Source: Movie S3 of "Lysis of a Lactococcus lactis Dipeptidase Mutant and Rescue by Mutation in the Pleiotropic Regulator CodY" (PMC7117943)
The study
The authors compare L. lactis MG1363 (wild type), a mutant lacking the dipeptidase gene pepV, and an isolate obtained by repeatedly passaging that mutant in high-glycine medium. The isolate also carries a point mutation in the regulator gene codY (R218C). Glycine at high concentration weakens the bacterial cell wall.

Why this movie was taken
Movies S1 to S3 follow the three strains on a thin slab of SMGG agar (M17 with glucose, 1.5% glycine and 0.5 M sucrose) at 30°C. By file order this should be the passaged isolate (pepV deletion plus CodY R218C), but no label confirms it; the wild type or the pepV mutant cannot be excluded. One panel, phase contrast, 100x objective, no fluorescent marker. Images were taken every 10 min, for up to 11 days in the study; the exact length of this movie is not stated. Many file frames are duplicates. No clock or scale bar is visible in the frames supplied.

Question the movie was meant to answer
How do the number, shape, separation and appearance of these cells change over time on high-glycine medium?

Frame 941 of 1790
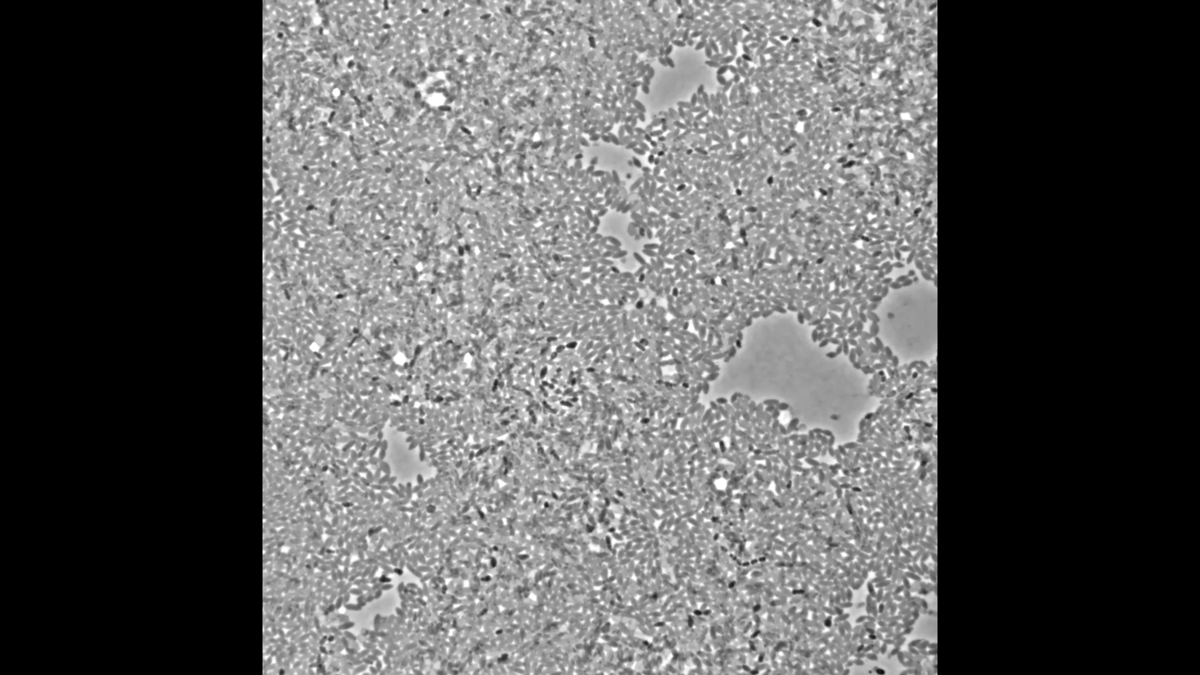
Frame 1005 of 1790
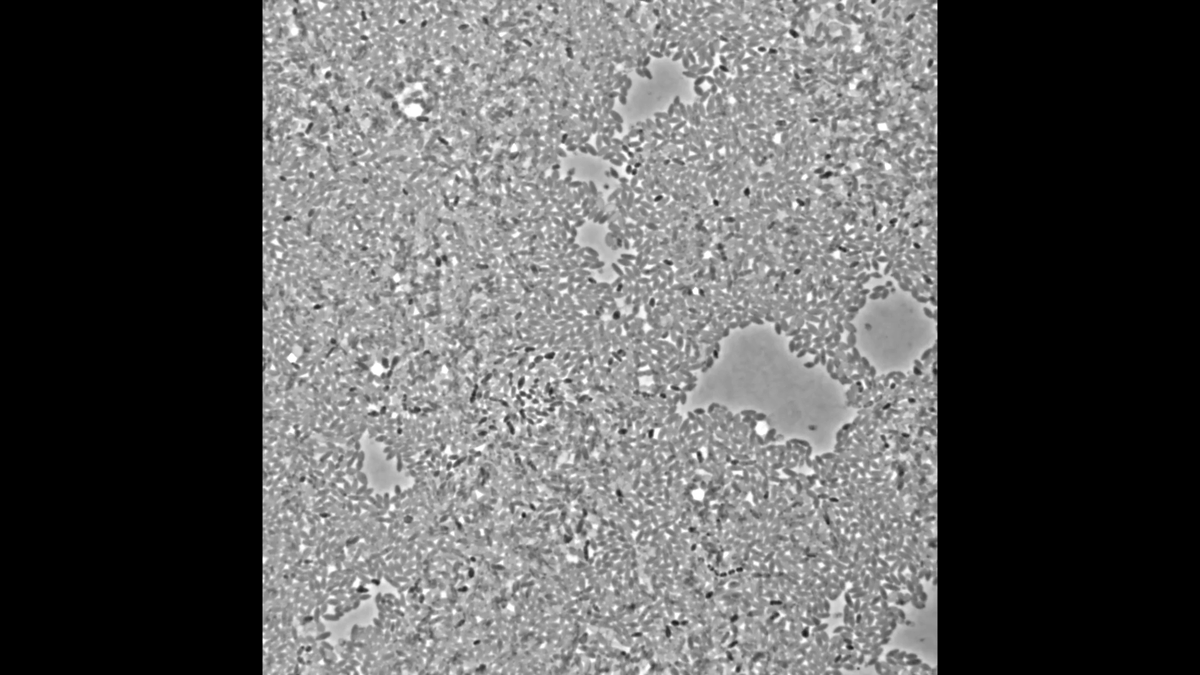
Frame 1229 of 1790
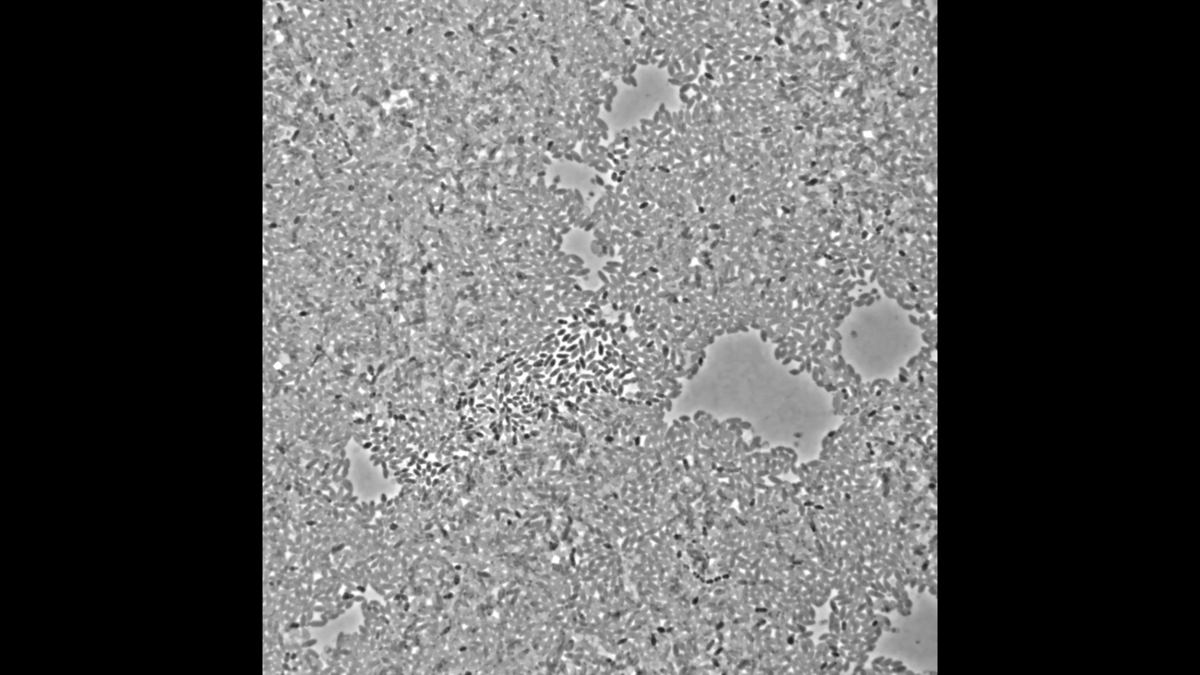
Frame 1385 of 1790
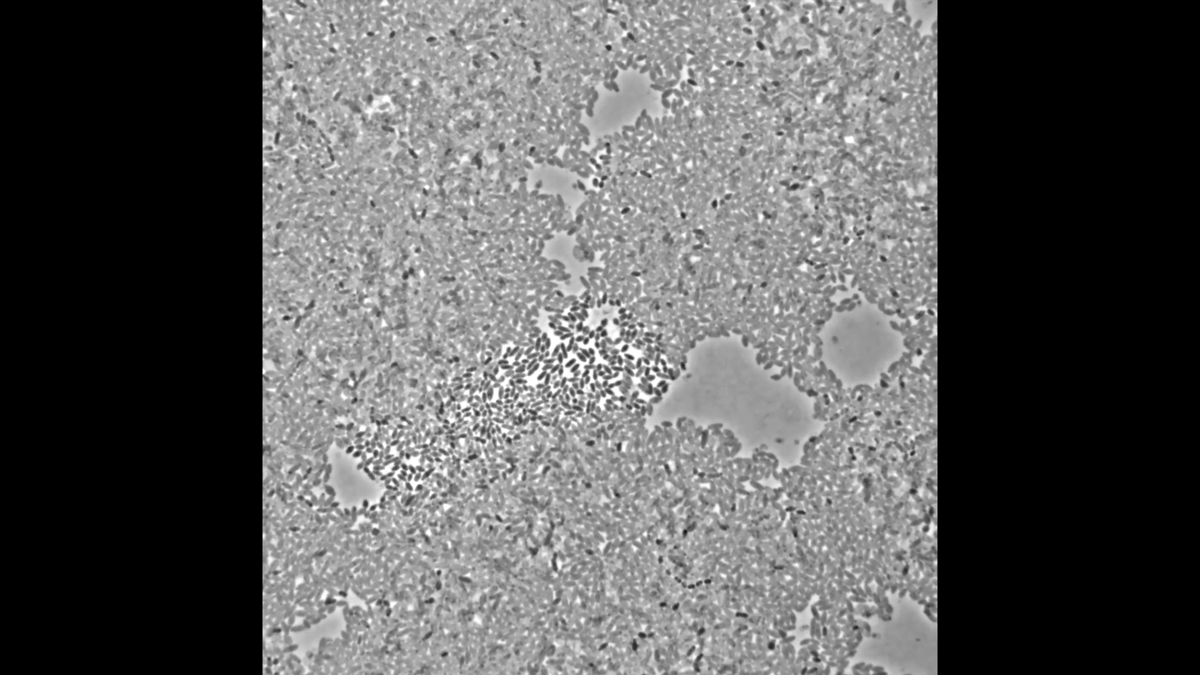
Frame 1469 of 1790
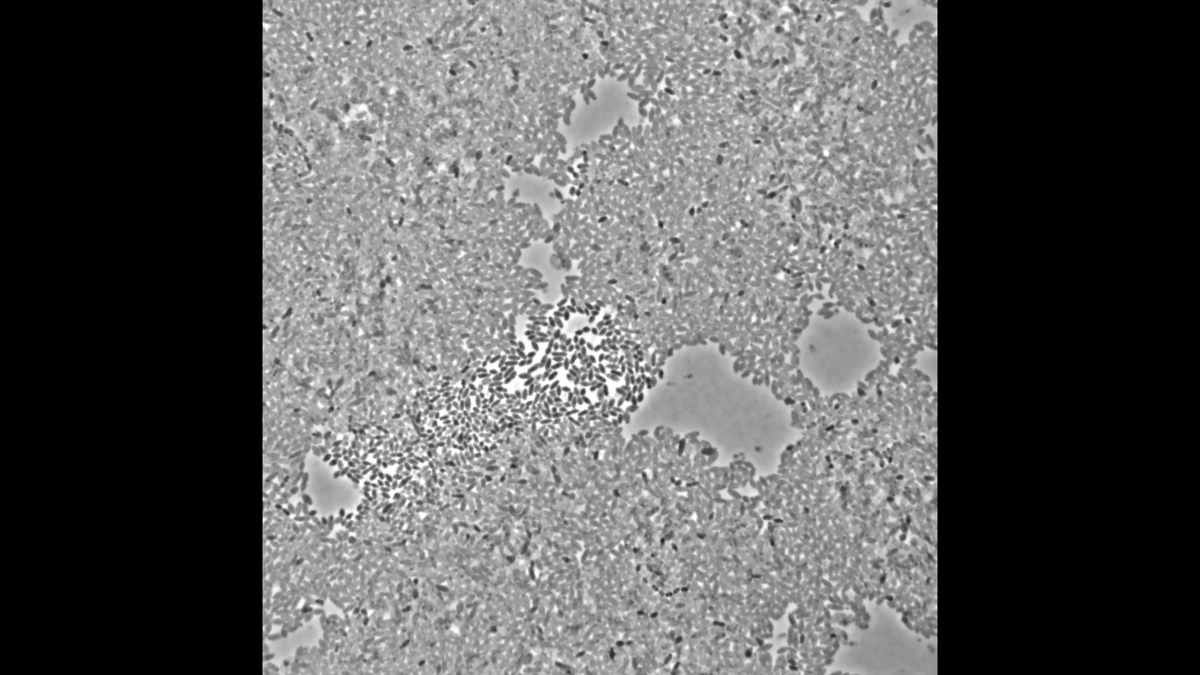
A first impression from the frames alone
A dark, shrunken cell state starts at separate foci and spreads between neighbours as a slow front in a stationary sheet. Seen: a few dark cells around frames 818-869 become a patch by about 941. A second focus forms beside the central opening by about 971-1005. The two join into one band by 1329-1385, and the upper edge is still advancing at 1789, while most of the sheet stays pale. Cells darken next to cells already dark, so a medium-wide trigger such as starvation or acid does not by itself explain the pattern. Inference: candidates are local dehydration or a changing fluid film, a diffusible signal or autolysin from dying cells, or induced prophage spreading like a plaque. The background predicts none of these. Most converted cells keep sharp outlines, which argues against classical lytic plaques.

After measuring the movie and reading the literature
Slow dark patch spreads through a bacterial sheet
In one five-day film of a packed bacterial layer, one zone slowly turned high-contrast from two or three starting points; the spread is seen, but whether cells pass it on or the film under the agar changes locally was not tested.

What cannot be shown comes first. There is one band, in one field, in one of three movies. No dye, tracer or cell-free control exists in these files, and neither other movie forms a comparable sheet. The cause is therefore untested.

What is seen is clear. In a confluent sheet of Lactococcus lactis, cells in one zone turn from pale to phase-dark, starting at two or three foci and merging into a band while most of the sheet stays pale. With drift removed, the high-contrast region stays at background until about frame 1060, then grows from about 3,200 px2 at 1120 to 36,000 px2 at 1660; it measures less afterwards as contrast falls. At 15 file frames per hour (inferred), the first dark cells appear near 56 h and the film ends near 119 h.

In two close-up strips the same cells darken where they lie over hours. Object counts do not fall and three control patches stay pale, so this is not lytic clearing or a global focus change; in the middle patch the count rises from 49 to 71, so some division is not excluded. 'Shrunken' does not hold well: 27 matched cells lose nearly half their grey level, but their length changes no more than in controls, width falls about 9%, and a second pairing shows no loss of area. Gaps in the band are brighter than equal-sized gaps elsewhere or earlier.

Converting cells had more dark neighbours than shuffled labels in 12 of 13 windows, over 236 conversions. But one dark neighbour beat none in only 7 of 13, and the shuffles do not control for location. A shared local environment fits equally well. I favour a local change of slab contact or fluid film, at only 45%: looser packing was measured in one of three band windows, the adjoining opening did not change grey, and darkening precedes loosening. A spreading cell state (25%) and local water loss (20%) remain open.

The strain guess should change: by eye, the wild-type row of Fig 5C matches this file. The paper says wild type grew and divided as normal and its figure stops at 70 h; it does not report the band. The supplement was unreadable as text and not viewed as images. The nearest other opened paper, on non-lytic phage release, shows no such front.

Conclusion: a real, unreported, single-field event of undetermined and quite possibly physical cause.

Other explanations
1. Spreading cell-state change (condensation at death, starvation, released factor): about 25%. For: converting cells had more dark neighbours than the shuffled 95% limit in 12 of 13 windows (236 conversions in all), and conversion is cell by cell. Against: 1 of 13 windows failed; even with at least 4 dark neighbours only 0.7-6.8% converted per 4 h; a shared local environment gives the same statistic; the front is much slower than free diffusion. Untested: viability, any signal.
2. Local osmotic concentration or water loss: about 20%. For: darker, perhaps slightly narrower cells. Against: length unchanged relative to controls, area 0.99 in the second pairing, sheet strain <0.3%.
3. Phage or prophage: about 4%. No fall in object number, so not a lytic plaque; non-lytic release (PMC8752148) is not excluded. Untested.
4. Focus, illumination or compression artefact: about 4%. Local, lasting over 40 h, three controls stay pale; late contrast loss may partly be focus.
5. Dark survivors regrowing: about 2%. Cells are seen turning dark, but the count rise in the middle patch (49 to 71) leaves some room.

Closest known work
Nearest papers actually opened: PMC7117943 (source): same movie; describes greyish dying cells and mutant ballooning; no spreading dark patch. PMC8752148 (opened in part): L. lactis releases phage and stays intact; same species and non-lytic, but another strain, chemical induction, no spatial front or darkening. What remains new is only the description of one slow, bounded dark band in one sheet.
Search results only, not opened: PMC3325977 (E. coli volume loss after imposed osmotic shock); PMC3869158 (some dying E. coli stay phase-dark); PMC4208374 (microcolony mechanics between glass and agarose); PMC6824842 (microscopic wetness around aggregates). Eight searches of titles and abstracts found no such front; patterns mentioned only in full texts or supplements would be missed.

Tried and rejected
Whole-slab shrinkage: rejected, strain <0.3% outside the band. Air entry through openings: disfavoured, constant grey. Lytic clearing: rejected, object counts do not fall. Strong shrinkage: not supported. Contagion from a single dark cell: not supported, 7 of 13 windows. General loosening of the band: not supported, 1 of 3 windows. Edge tracking along band normals was noisy and is not used. Limits of the neighbour test: fixed darkness threshold, overlapping cells counted as dark, 10-33 conversions per 4-h window (the script's printed label '8h' was wrong: 60 frames = 4 h), and shuffles do not hold location fixed, so local environment is not controlled. Opening areas late in the movie are affected by cropping and by merging with band gaps. Not run: a location-controlled contagion test, and a comparison of gap brightness at matched cell darkness and density.

